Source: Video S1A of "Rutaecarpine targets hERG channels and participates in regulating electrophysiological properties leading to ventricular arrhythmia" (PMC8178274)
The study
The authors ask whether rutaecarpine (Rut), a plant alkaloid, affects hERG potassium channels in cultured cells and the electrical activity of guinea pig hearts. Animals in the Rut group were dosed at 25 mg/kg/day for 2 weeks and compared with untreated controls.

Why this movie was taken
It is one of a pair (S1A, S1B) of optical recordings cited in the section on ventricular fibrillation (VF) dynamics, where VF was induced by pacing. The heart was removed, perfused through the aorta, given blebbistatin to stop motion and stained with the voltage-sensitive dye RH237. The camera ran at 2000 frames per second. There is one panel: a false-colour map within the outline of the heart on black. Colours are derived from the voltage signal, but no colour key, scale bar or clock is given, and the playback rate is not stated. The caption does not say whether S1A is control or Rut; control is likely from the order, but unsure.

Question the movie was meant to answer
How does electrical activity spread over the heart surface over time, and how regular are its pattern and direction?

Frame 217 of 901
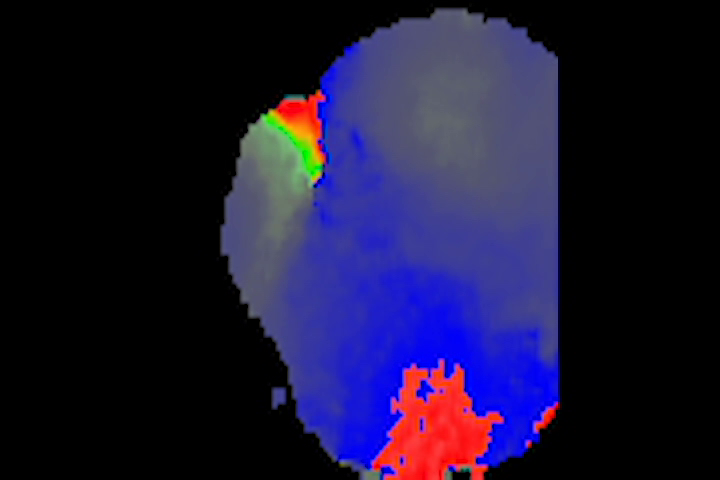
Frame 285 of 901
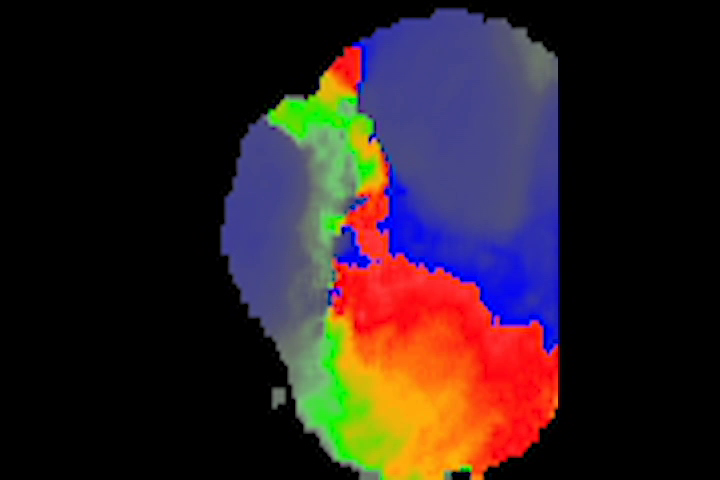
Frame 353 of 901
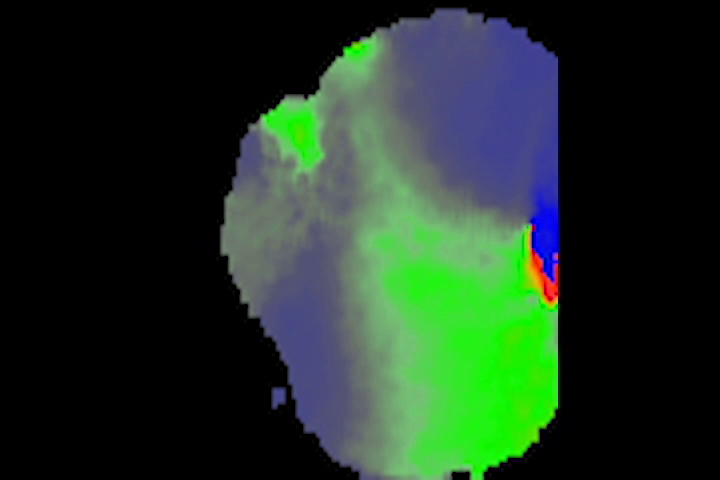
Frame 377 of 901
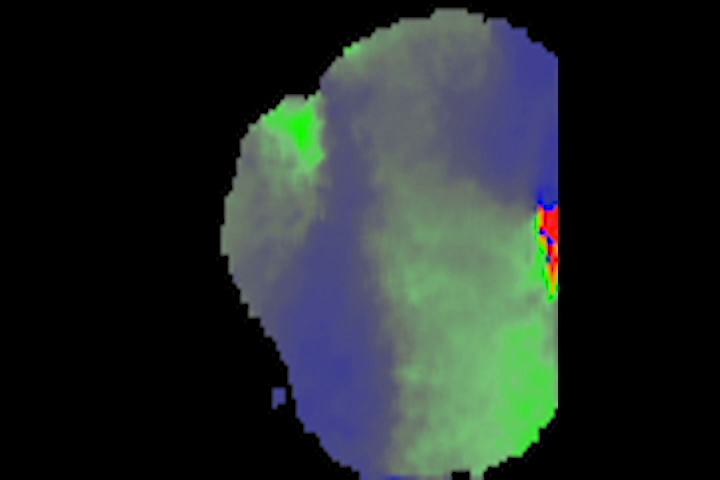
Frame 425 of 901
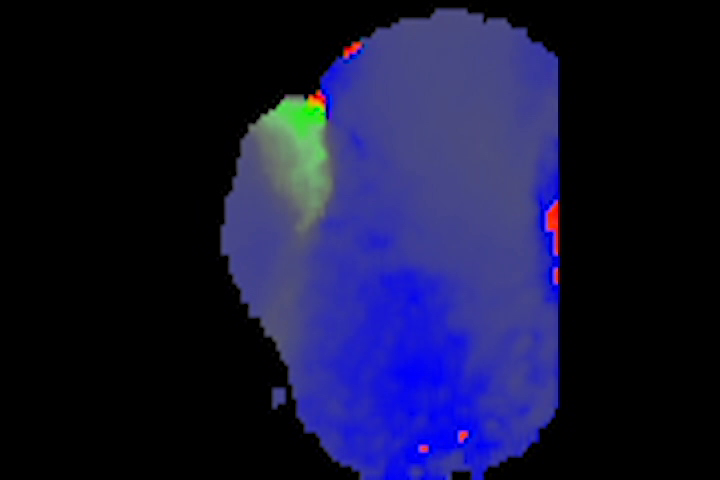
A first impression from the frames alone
The amount of core that runs backward before reactivating alternates: large, small, large, small. Seen: much of the far-end core retraces its classes before the first and third waves (181-206, 618-647). Before the second it mostly advances to near-synchrony (412-438), and before the fourth only islands reverse (823-849). Established: repolarisation alternans leaves recovery incomplete on every other beat and can promote wavebreak. Inference: a period-two state during VF, in which incompletely recovered myocytes are re-excited on alternate cycles, is plausible and could depend on IKr. Four onsets are few, and shallow deflections can make phase run backward.

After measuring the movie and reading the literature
Phase-map patch runs backward on alternate beats
In one false-colour movie of an untreated guinea pig heart in fibrillation, the area whose colours run backward is large before waves one and three and small before waves two and four, but only about a ninth of the core pixels alternate individually and the calculated phase appears to pass near its undefined point there, so four waves do not establish an every-other-beat failure to recover.

Limits first. This is one untreated heart, one movie and four onsets, shown as calculated phase. Amplitude, diastolic level and action potential duration are not in the file, so recovery itself cannot be tested.

What is seen. Figure 7C gives the key; the supplement names S1A as control. Most core pixels run red, green, grey, blue and wrap. Before wave 1, 18.4% of 2511 core pixels run backward by more than 0.3 cycle; before wave 2, 0.1%; wave 3, 24.7%; wave 4, 2.6%. The order holds in 4 of 4 onsets and for every threshold and core definition tried. The area observation is confirmed. Pixel by pixel it is weaker: of 752 pixels that ever reverse, 274 alternate strictly, while 412 reverse before wave 1 or wave 3 only.

What it probably is. Neighbours that took opposite routes agree within 0.05 cycle both before and after in 294 of 359 pairs; 21 still differ by more than 0.1. The reversal is fast, about 0.43 cycle in ten file frames against 0.11 in the wave-1 patch before wave 2. This is how a trajectory behaves near the phase origin, where phase is ill-defined and a small difference becomes all-or-none. Sampled top and left sites never complete a loop, and frame 1 is nearly two-valued, so centring looks poor. Phase methods do require a zero-mean signal. This mechanism is inferred.

Something physical probably varies too. Reversing pixels have shorter local intervals with probability 0.95 and 0.92. That evidence is partly circular, since interval and reversal come from the same phase, and the rest of the core also shortens at the third interval without reversing.

Is it period two? Random ordering gives large-small-large-small with probability 21%. S1B reverses before 3 of 3 onsets with no such order. The published control trace, at an unnamed site, shows no negative lag-1 correlation beyond -0.03, by eye. Against my reading, the toy model makes the strict pattern 2 to 10 times likelier when alternation is imposed, and the strict string is rare without it. So alternans is unproven, not excluded. IKr dependence is untested.

Singularity counts in the lower heart reach 9.7 and 8.8 at the large reversals, but ordinary wavefronts give 6-7. Some counted wavebreaks may therefore be phase-origin effects; I did not show how many. Figures 5 and 6 plot no beat-to-beat alternation. The nearest known work, PMC9981424, shows paced alternans before VF in guinea pig hearts. What is left is a small case of a known kind.

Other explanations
A. Sustained repolarisation alternans with re-excitation of incompletely recovered cells, about 20%. For: strict area order in 4 of 4 onsets, 274 strictly alternating pixels, long-short intervals, toy model favours it. Against: 2237 of 2511 core pixels do not alternate strictly; four exchangeable values give this order with probability 21%, either order 42%, both odd above both even 17%; 0 of 1 other movies repeats it; the published control trace (about 30 cycles, site unknown) has its two deepest early troughs three beats apart and lag-1 correlations of -0.03 to 0.18, eyeballed, though a weak alternating component in troughs (0.72-0.89 s.d. units, no null computed) was also obtained. If grey/green is the signal peak (inferred), the backward path ends in the trough colour and does not show failed recovery.
B. A few beats of long-short arrival times from a changing entry site, about 15%. For: intervals. Against: not separable from the main reading with phase alone.
C. Pure display or noise artefact, about 5%. Against: coherent patches, overlap 333 px, left-to-right sweep (r=0.52, 0.85).
D. IKr dependence: untested; S1A is the untreated group and there is no blocker arm for this movie.

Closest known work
Nearest: PMC9981424 (opened), guinea pig hearts, optical mapping, APD alternans preceding spontaneous VF under E-4031. Same species, method family and alternans idea; differs in being paced, before VF, with IKr block and measured APD. Left as new: only the phase-reversal pattern inside VF in one untreated heart over four onsets, with cause unknown. Others: PMC6516663 (opened), rabbit discordant alternans before VF, paced. PMC5362653 (opened), Hilbert phase needs a zero-mean sinusoidal signal; the methodological basis of our reading. PMC9572396 (opened), phase inversion mistimed with irregular cycles; atrial electrograms. PMC9901579 (opened), Hilbert phase fails for non-periodic signals; sheep. PMC13705599 (opened), phase breaks down near phase defects. PMC3390356 (abstract only), cycle-length oscillation and alternans, paced.

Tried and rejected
Duplicate frames as cause: they only pause motion. Decoding error as cause: errors rise at mixed-colour edges, but single-pixel traces run green-orange-red. Threshold and core choice: order unchanged. S1B as repeat: no order; its windows came from the whole-mask red/blue fraction, so sites out of step may be missed. Published trace: eyeballed, low resolution, unknown site. Deducing the phase formula: dropped, because a derivative embedding also retraces in the toy model. The toy model is not fitted to the data and does not reproduce the strict pattern well. Singularities as a specific marker of reversal: rejected, since ordinary wavefronts give 6-7 per frame.

